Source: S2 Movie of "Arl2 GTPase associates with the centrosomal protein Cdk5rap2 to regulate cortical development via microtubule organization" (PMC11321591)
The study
The authors ask what the small GTPase Arl2 does in the developing mouse cortex. They alter Arl2 levels in cultured mouse neural progenitor cells (mNPCs) and in embryonic brains, and look at proliferation, differentiation, migration, microtubules and mitochondria.

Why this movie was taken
It is the knockdown half of a pair of automated Incucyte live-imaging films; S1 Movie is the control (scrambled shRNA). The cells are primary mNPCs isolated from embryonic day 14 mouse cortex and given a short hairpin RNA against Arl2 (shArl2). The shRNA vector also carries GFP, but the frames are greyscale transmitted-light images with no fluorescence colour shown. Single panel, one field of 4.34 x 3.25 mm (14.10 mm²); scale bar 1.10 mm. The caption says 4 days of imaging; the printed clock (days, hours, minutes) reads 1d 16h 0m in the first usable frame and 4d 0h 0m in the last. The frame interval is not stated, and some frames are repeats.

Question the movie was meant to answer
How does the population of Arl2-knockdown mNPCs change over time in culture, for comparison with the control film?

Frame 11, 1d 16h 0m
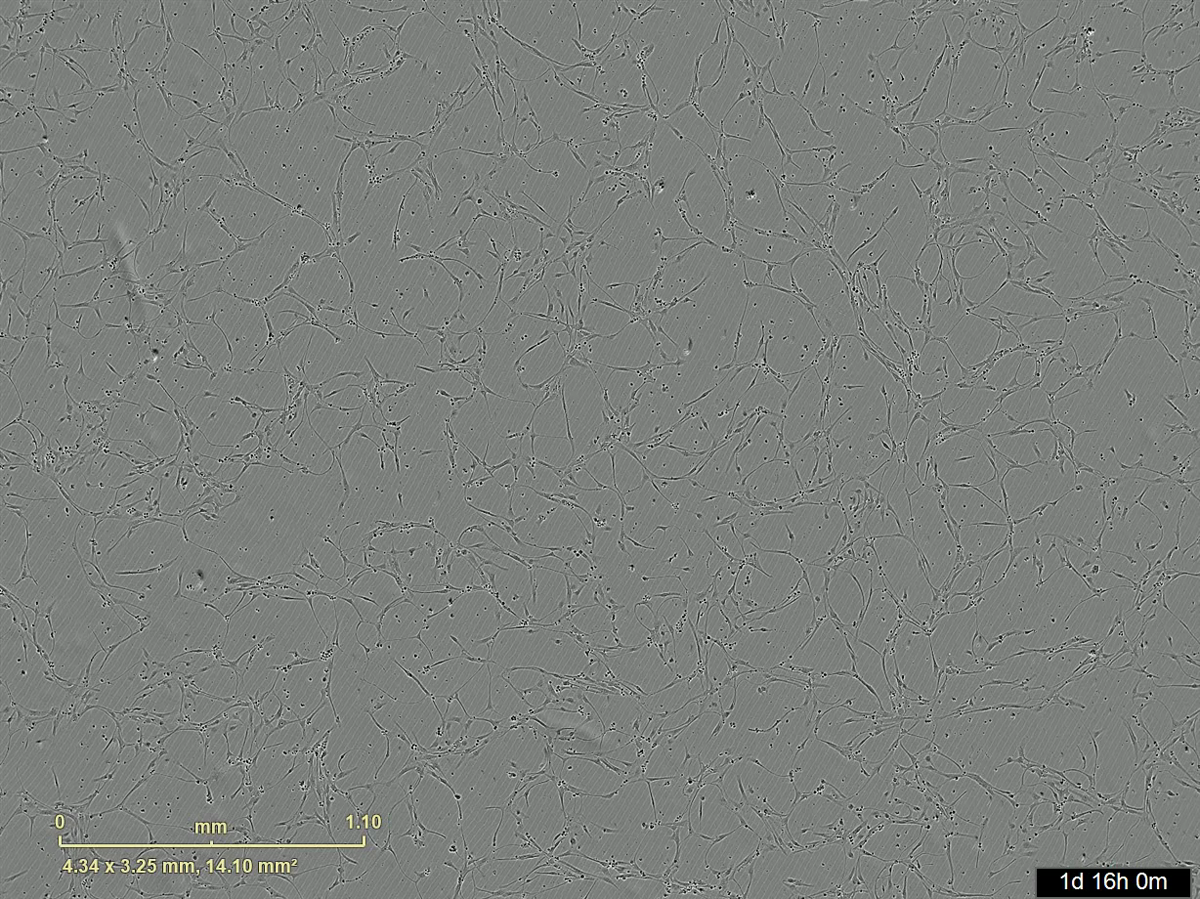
These are neural progenitors from embryonic day 14 mouse cortex, the dividing cells that normally either renew themselves or produce neurons. On a dish they attach, extend processes, crawl and round up to divide, all of which depend on microtubules for shape, transport and the spindle, and on mitochondria for energy. Arl2 touches both: in other systems this small GTPase works with tubulin-folding cofactors to supply assembly-competent tubulin, and a pool of it acts in mitochondria. The hairpin should lower Arl2, and the film asks whether the population can still expand and sustain itself.

At 1d 16h the progenitors are attached and well spread but far from confluent. Most are slender, bipolar or few-armed cells whose long processes meet those of neighbours, linking them into a loose mesh around bare substrate. Such extended processes suggest that a working microtubule array remains at this stage, perhaps because existing Arl2 and tubulin have not yet run down. Many small, round, refractile bodies sit along the strands and in the gaps; they are probably a mixture of dead or poorly attached cells and fragments, with some possibly rounded for mitosis. Without the GFP channel, knocked-down cells cannot be told from untransduced ones, and one frame cannot show growth or loss.

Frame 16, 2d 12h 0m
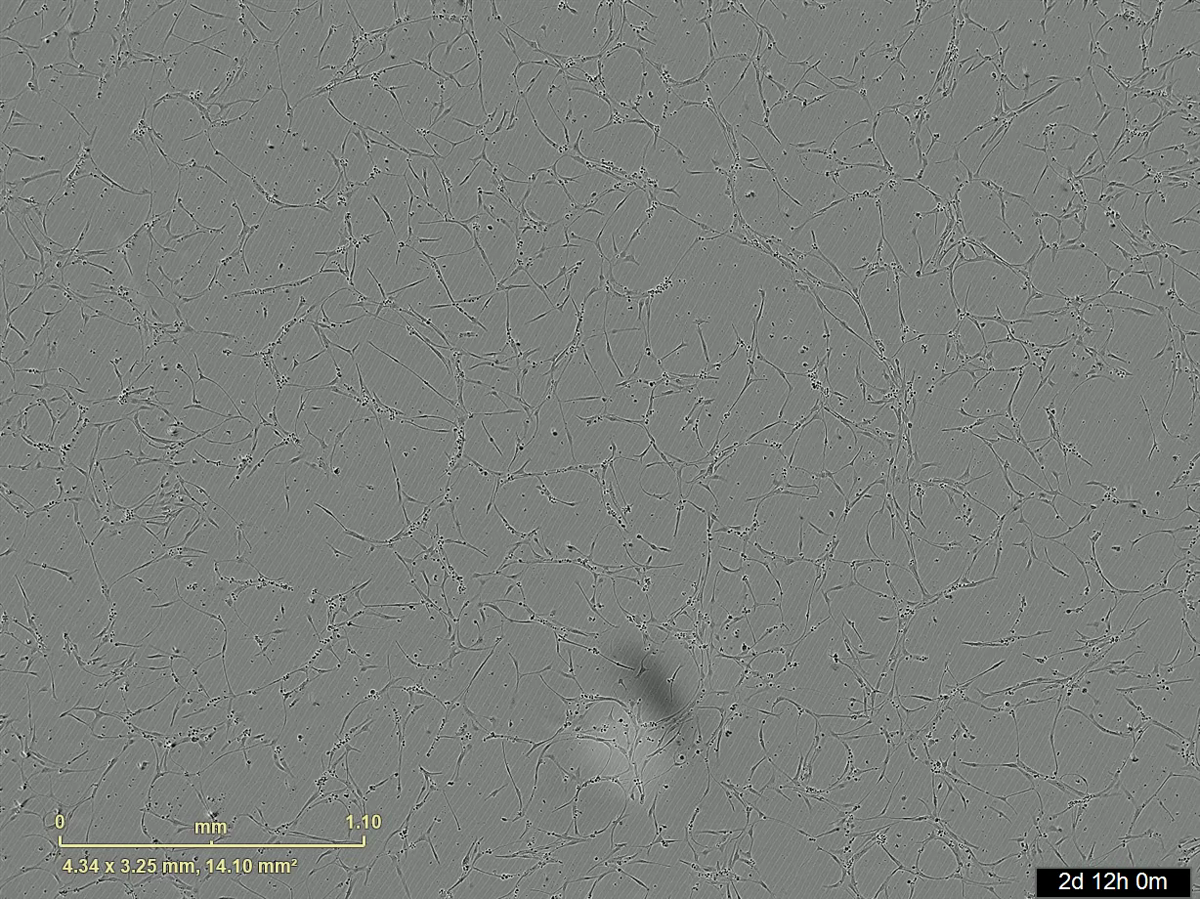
The progenitors have rearranged over these 20 hours with little expansion. Cells cover about 20% of the substrate, against 19% before, whereas in the control film cover rises from about 22% to 32% over the same 20 hours. Cells handled alike can therefore fill in noticeably in this time, and the knockdown culture is falling behind. Division is probably slow, or births are being offset by death or detachment; cover alone cannot separate the two, and cortical cycle times vary widely, reaching 26–29 hours in intermediate progenitors at this age (PMC6744691).

The cells are still motile: few strands keep their earlier layout, and in places the mesh has drawn into narrower cords around open gaps. Long processes persist, so any tubulin shortage has not collapsed cell shape; spindle assembly could still be more sensitive. Small round bodies now sit more often in beaded rows and clumps along the cords. They may be dying cells and fragments gathered by crawling neighbours, but some could be small daughters or young neurons riding on progenitor processes.

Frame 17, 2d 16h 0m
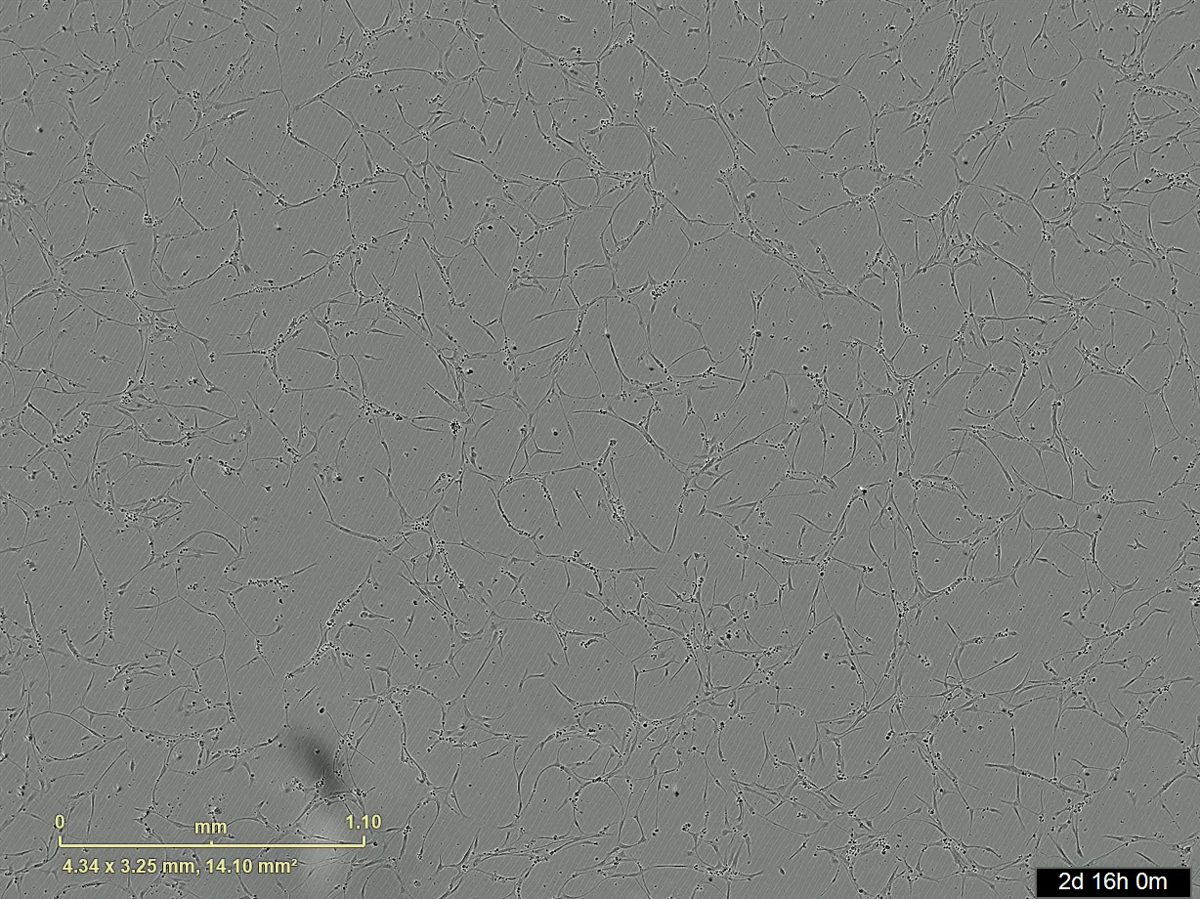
The progenitors keep pulling their network into new shapes, with no clear gain or loss of cells. Four hours is only a fraction of a cycle, so this interval says little about division rate. It does show how fast the mesh turns over: major cords can still be recognised, but individual links have broken, shifted or formed anew, and many slender cells have changed position or direction. Crawling and process remodelling, and so the cytoskeleton behind them, still work in much of the population, though untransduced cells may contribute.

In one place, a beaded row of small round bodies roughly 200 µm long has given way to a compact clump, and a neighbouring beaded strand has gathered its bodies at a branch point. The bodies are probably dragged together as the attached cells shorten or move, which favours adherent cells or remnants over loose debris. Their clustering is therefore not evidence of new death, and shape alone cannot tell dying cells from young neurons.

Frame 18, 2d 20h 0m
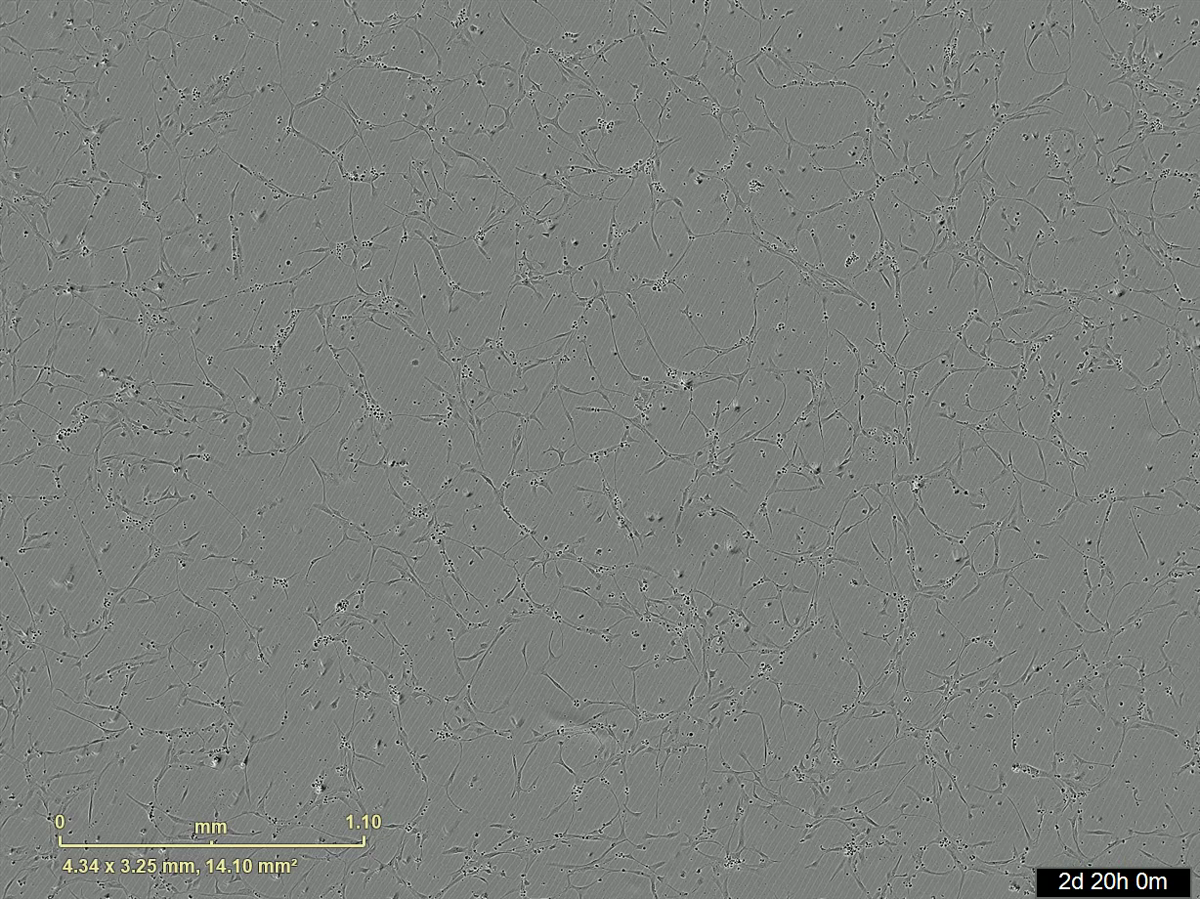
The progenitors' mesh loosens as its cells flatten: many now look broader and paler, several long cords have split into shorter pieces, and an arched strand has lost its shape within these four hours. In the control film the cells also turn flatter and paler at this same clock time, so a shared cause, probably a medium change or a focus shift, explains this better than Arl2 loss. One long beaded strand has shortened into compact clumps, as happened elsewhere earlier, which fits cells pulling in processes or losing neighbours they were anchored to. Many cells still hold long processes, so this is remodelling, without wholesale collapse of microtubules.

Round bodies now also lie in the gaps in greater number, and blurred ones, as if above the substrate, have roughly doubled. The control shows no matching rise, so these are probably cells or clumps rounding up and letting go, an early hint that detachment or death is offsetting births. A disturbance of the medium could still have lifted loosely held bodies, so the rise needs to persist. These blurred bodies qualify my earlier view that the round bodies are mainly adherent. Paler outlines make cell cover look lower here, which cannot be read as cell loss.

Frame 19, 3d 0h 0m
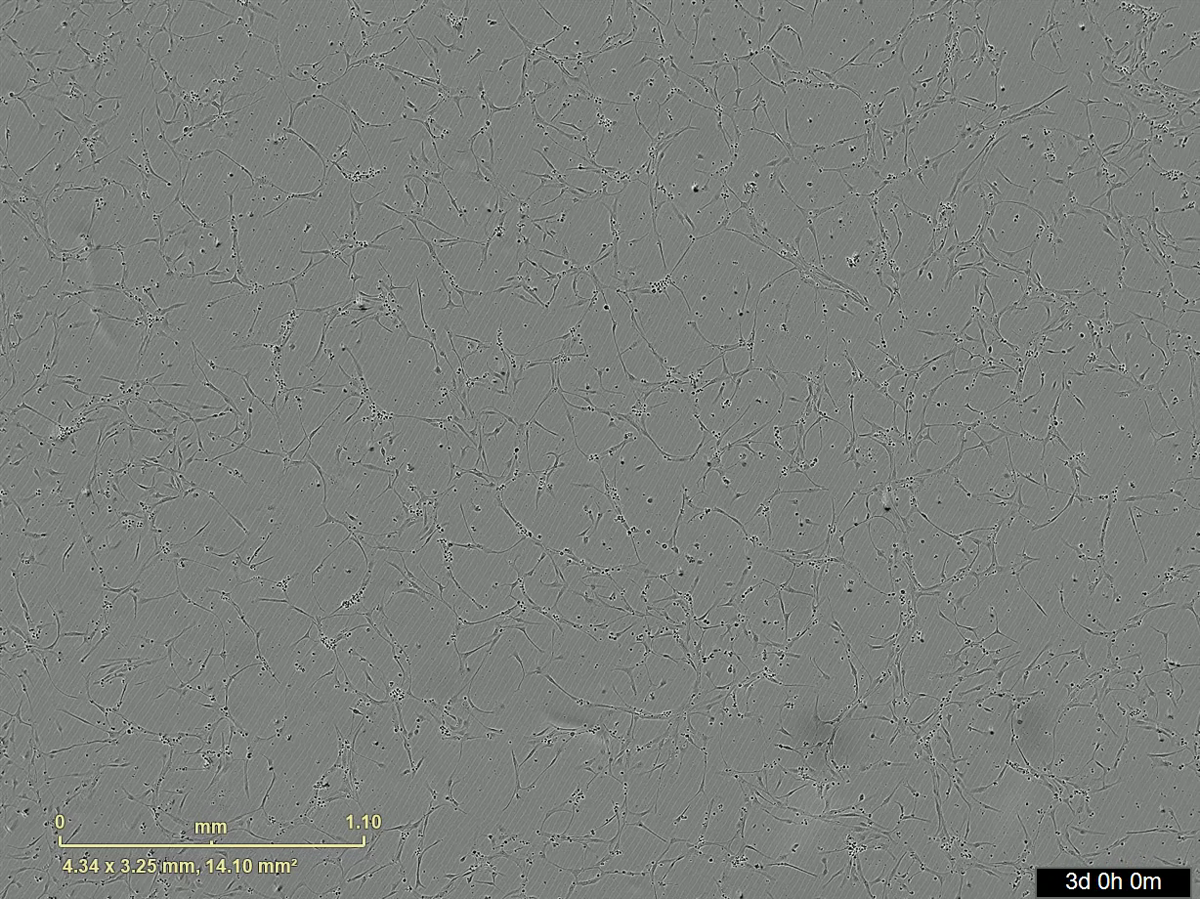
The progenitors are still rebuilding their mesh, and the loosening has not gone on to collapse. Old links have been lost, but slender and branched cells have joined into new arcs and long cords around the gaps, while a thick cord between two cell-rich areas has kept its course. Cells are therefore still extending processes and finding neighbours, which needs working actin and microtubules, at least in the cells doing it; these may include untransduced ones.

Fewer blurred bodies now lie above the substrate, so the detachment I suspected at 2d 20h has not built up and may have been partly passing debris or focus. Many small round bodies remain in gaps and along cords, so ongoing death is still possible. One dense clump has opened into a beaded row along its cord, suggesting that clumping can reverse as the cells beneath move.

Cell cover looks at most slightly changed and substrate stays bare, which still fits slow division or births balanced by loss.

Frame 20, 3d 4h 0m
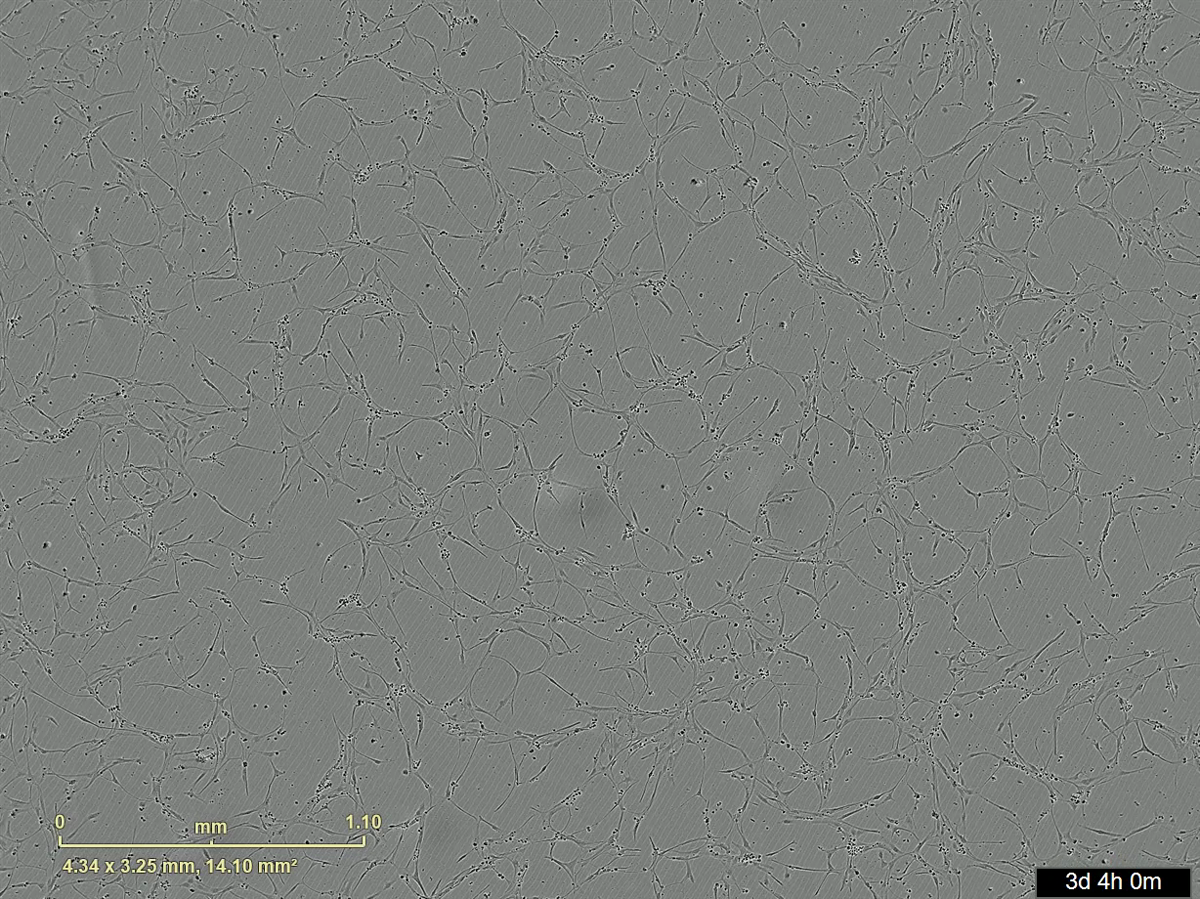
The progenitors have drawn back into a better-connected mesh, so the loosening at 2d 20h now looks like a passing phase rather than the start of decline. Neighbours that were separate or only loosely joined now line up end to end, enclosing rounded gaps roughly 200–400 µm across, while several thick cords and branch points hold their course. Cells probably pull on one another through these contacts, so slack links straighten or arc and bare areas open between them. That takes adhesion and actin-based contraction, with microtubules supporting the long processes, at least in the cells doing it.

Fewer round bodies seem to lie loose in the gaps, and many sit on cords and junctions, which fits capture by moving cells, although some may have washed away. Cell outlines are crisp again and cover is back to about 20%, the same as at 2d 16h. The cells have recovered their slender form, with no net gain over those 12 hours. Substantial bare substrate remains, so there is still no sign of brisk expansion.

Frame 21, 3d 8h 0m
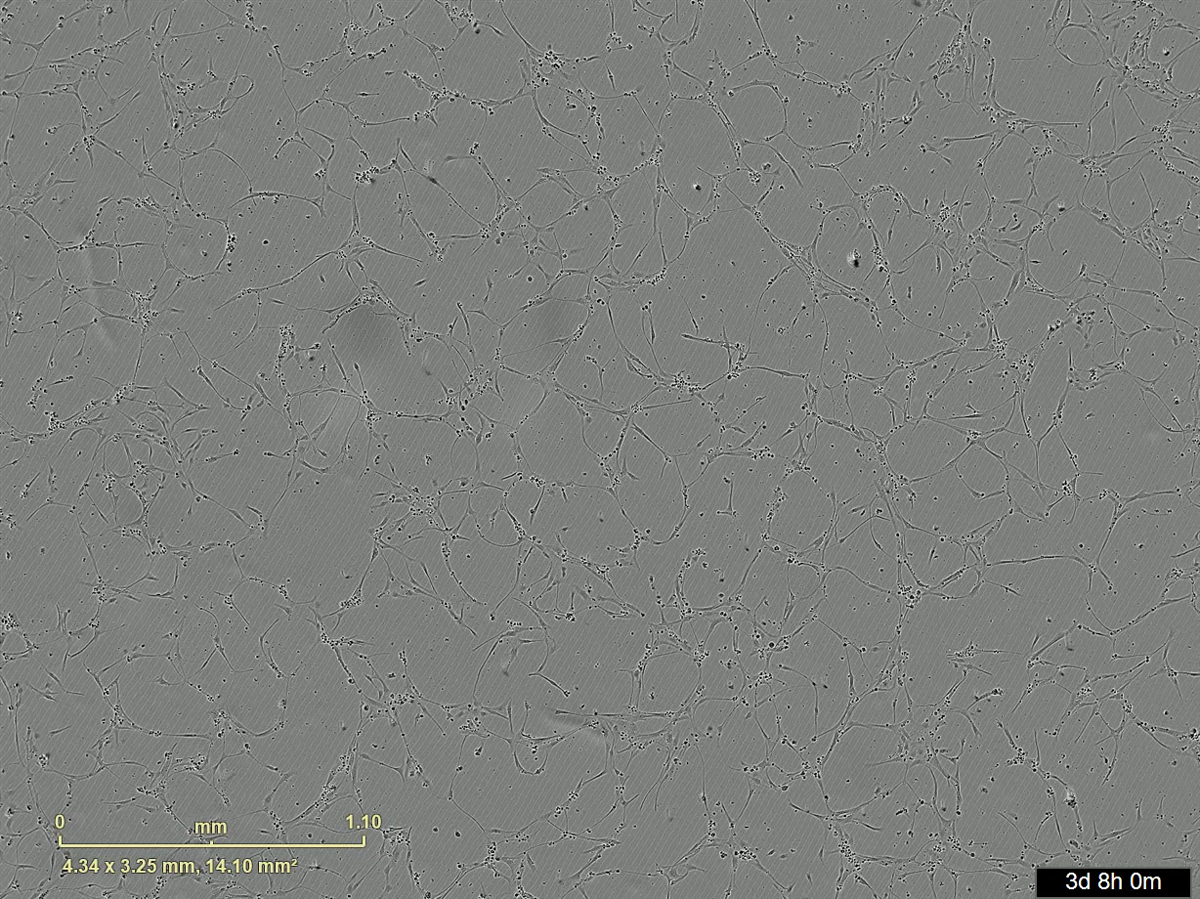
The progenitors' mesh is coarsening: cells gather into fewer cords and junctions, and the fine links between them disappear. Several neighbouring openings have merged into bare areas about 400–500 µm across, where slender cells and thin processes crossed four hours ago. Larger junctions and some long cords hold their place, so the cells are probably pulling toward existing anchor points by actin-based contraction, adhering more to each other than to the dish.

Cells cover about a tenth less substrate than four hours ago, roughly 18% against 20%, with the faint, thin processes contributing much of the loss. In the control film the gaps keep closing over these same hours, so this opening is not shared. Round bodies now form denser beaded rows along the cords. Some may be swept in as gaps open, but others may be cells that withdrew their processes and rounded up, as stressed or dying cells do. Loss of spread cells is therefore possible, though compaction alone could shrink the cover. Many survivors still extend long processes, so microtubules have not failed throughout the population.

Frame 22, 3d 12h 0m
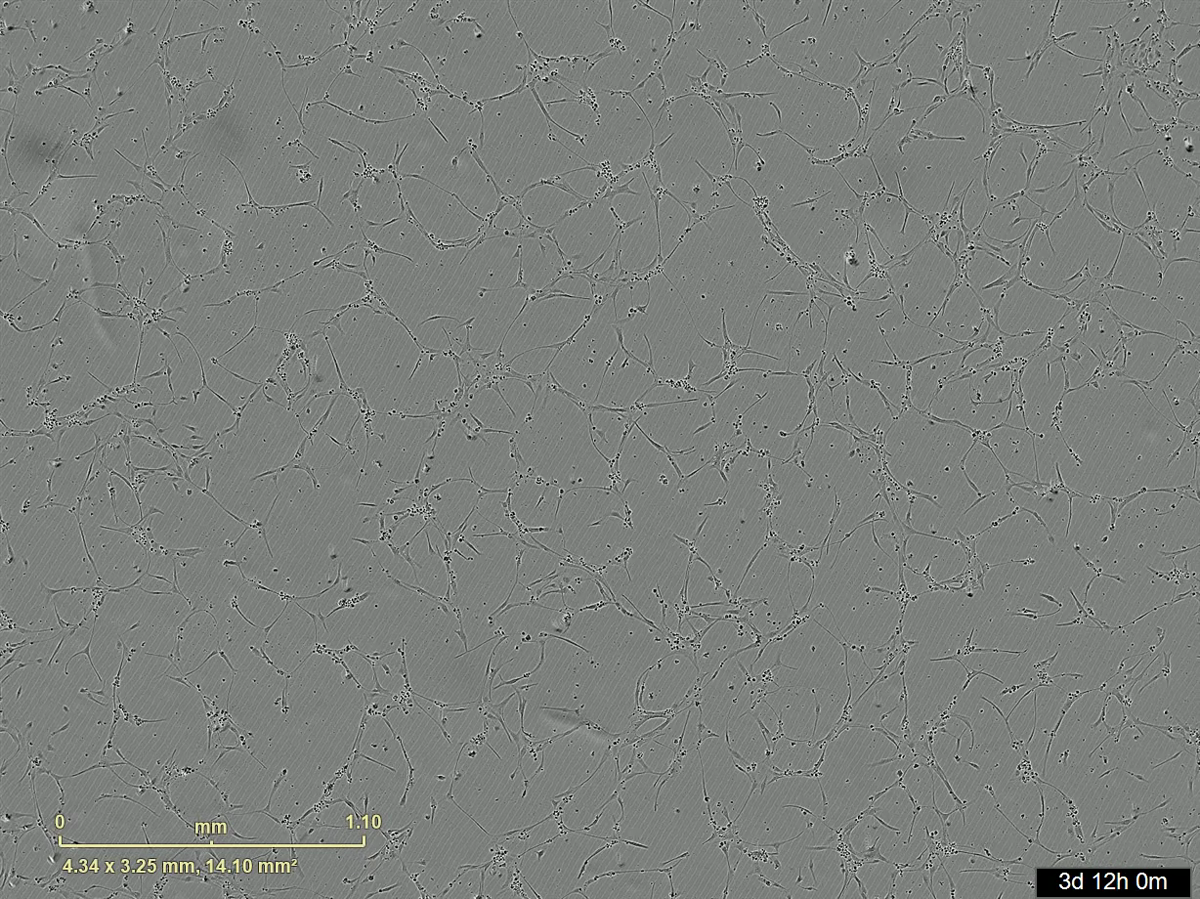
The progenitors' mesh is breaking into shorter chains and star-shaped groups, as cells keep hold of local junctions but lose the long links between them. One cord of roughly 0.5 mm has come away from its junction, leaving a gap of about 100 µm while both parts remain attached to the dish. Cells are probably still pulling on their neighbours, so the weakest contacts give way; a cell dying or withdrawing its processes within a cord could do the same.

Assembly continues beside this breakage: slender cells have joined into new chains, and one dense beaded column has opened into a small loop. The coarsening I described at 3d 8h is therefore not a steady march toward fewer, thicker cords.

Beads remain concentrated at junctions, with no clear surge of loose bodies to mark a wave of detachment. Cell cover shows no gain, so net expansion is still absent, though survivors keep long, presumably microtubule-supported processes.

